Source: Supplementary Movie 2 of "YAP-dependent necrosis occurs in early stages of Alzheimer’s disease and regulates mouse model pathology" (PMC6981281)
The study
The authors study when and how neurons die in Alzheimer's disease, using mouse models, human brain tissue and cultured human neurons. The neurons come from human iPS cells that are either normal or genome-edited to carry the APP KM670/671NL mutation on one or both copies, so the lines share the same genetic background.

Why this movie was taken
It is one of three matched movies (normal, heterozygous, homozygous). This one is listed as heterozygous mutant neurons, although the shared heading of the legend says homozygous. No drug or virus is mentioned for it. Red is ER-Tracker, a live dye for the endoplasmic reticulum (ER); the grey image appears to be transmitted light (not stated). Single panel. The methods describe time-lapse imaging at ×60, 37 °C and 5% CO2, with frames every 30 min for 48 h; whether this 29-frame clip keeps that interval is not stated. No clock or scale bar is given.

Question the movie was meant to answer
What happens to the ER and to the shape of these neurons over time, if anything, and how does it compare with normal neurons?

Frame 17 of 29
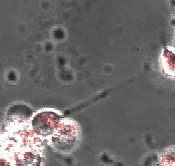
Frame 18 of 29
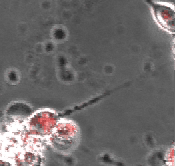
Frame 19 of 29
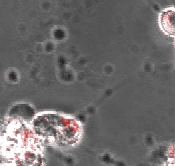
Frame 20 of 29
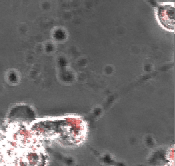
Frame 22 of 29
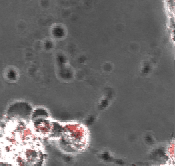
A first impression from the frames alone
The central dome appears in the same step as the taut soma edge relaxes and the long process breaks. In the frames, the soma flattens between the cluster and the adjoining cell (19-21). Its upper edge is almost straight at 20-21, and the process is continuous and reaches the far cell at 21. At 22 the process is in pieces and a round, ER-poor dome stands above the cluster-side ER. Bleb mechanics is established knowledge: internal pressure can lift membrane where the cortex is weak or weakly attached. Inference: sudden loss of axial tension, or prolonged stretching of the cortex, may trigger the balloon, so swelling would be partly a mechanical failure and not only an ER folding failure. The reverse order, or a shared calcium or cytoskeletal cause, fits equally well because both happen within one interval.

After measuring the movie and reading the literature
Balloon appears as a bent nerve process fragments
In one dying mutant neuron a balloon appeared between the same two pictures in which its long process broke up, but the process was already bent, and in two of three other mutant cells the balloon began while the process was still joined, so a snapped tether is not a good general explanation.

A neuron carrying one mutant APP copy lies between a cluster of dying cells and a rounded neighbour, with a long beaded process running to a distant cell. The first reader saw a balloon appear just as this process broke and proposed that lost tension released it. The tests that would settle this (faster imaging, cutting a process, calcium or actin reporters) cannot be run here.

The coincidence is real at this frame rate, in one cell. The process can be followed across the field at 20 and 21 and is in pieces at 22. The dome is clear at 22 and enlarges until about 26. Its left end may already lift at 21, so the order within the step is unknown. Drift and repeated frames do not explain it.

The mechanical reading is weak but not excluded in this cell. The process was straight and dark at 15, but at 20-21 it is pale and bent. The edge beside the dome is equally straight before and after the break (1.25 and 1.30 px), and the bridge it spans survives to the end. Against my reading, the right-hand cell, from which the process then leaves, sinks about 8 px away from the process over 21-24, and the edge tilts. That could be slow recoil. However, about 4 px of sinking came at 20-21, before the break, and the cell does not move back toward the cluster. Which cell owns the process is also uncertain.

Other movies argue against breakage as a general trigger. In 2 of 3 other mutant cells the dome came first: movie 8 (heterozygous; process attached for about five more frames) and movie 3 (homozygous; protrusion at 7-8, process lost at 9). In movie 9 (homozygous) one process decays over 13-16, just before the dome is clear at 17, while a thicker one persists. Normal movies 1 and 7 show no clear dome. Across these four events, then, process decay and ballooning have no fixed order. A shared dying programme is the best explanation, by inference. A soma-stretch effect rests on one cell, and the other three showed no comparable stretch.

The authors print apparently this same cell in Fig. 10m as ballooning necrosis: process visible up to 180 min, dome without it at 270 min. No passage found times the break. Axon swelling and rupture in degeneration, and blebs from weak cortex (abstracts), are known. This is an ordinary pairing of known features of neuronal death.

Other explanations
1. Loss of process tension triggers the dome (first reader's idea), about 14% for this cell. For: same interval; right cell shifts about 8 px down, away from the process, over 21-24, and the edge tilts. Against: about 4 px of shift occurs already at 20-21, before the break; process bent at 20-21; no movement back toward the cluster; edge beside the dome stays straight; dome precedes process loss in 2 of 3 other cells.

2. Stretching or thinning of the soma at 19-21 weakens the cortex locally, independent of the process, about 10%. For: the flattened soma directly precedes the dome, which sits at the end of the stretched edge. Against: in 3 of 3 other cells (movies 3, 8, 9) the dome arose without a comparable stretch. Cortex not imaged.

3. The dome belongs to a neighbouring cluster cell, or emerges from behind the soma, about 6%. For: it abuts an older cluster dome and cell bodies overlap. Against: a compact ER body lies directly under it from 21 on, joined to the bridge; the authors arrow it as this cell's balloon (Fig. 10m).

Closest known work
Nearest: PMC6981281 (source, passages and figures opened). Same cell and same balloon in Fig. 10m. Differs only in that process break-up is visible there but not discussed. Left as new: the frame-level note that the break and the dome fall in one interval in this cell, and that the order varies across 4 events.

PMC7508847 (passages opened): axonal spheroids swell with calcium and rupture before axon disassembly after injury. Same: swelling then break-up. Differs: axons separated from their cell bodies, no soma balloon.

PMC5341362 (passages opened): TRIAD with enlarged ER in Huntington's disease by electron microscopy and staining; no process mechanics or live timing in the passages read.

Search results only, not opened: PMC3758302 (neurons stiffen before bleb damage), PMC10329692 (neurite retraction and blebbing in dying neuronal cells), PMC6056535 (cortex loss and tension-induced blebbing), PMC5709380 (blebs from pressure and weakened cortex).

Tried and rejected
My first draft said the cell did not recoil. That rested on horizontal position only; the same call shows a downward shift of the right cell, so I withdrew the statement. Least-cost tracing with free right-hand endpoints gave wandering paths and was discarded; repeated with start points set by eye and overlays inspected, and frames with detours at the right end (14-17, 19, 22-25) were judged from pictures, not tortuosity. The ridge score for movie 9's thin right process was too noisy to use. Drift, background jumps and repeated frames were rejected as causes. Domes and processes in movies 3 and 8 were timed by eye only. No tool calls remained for further tests.

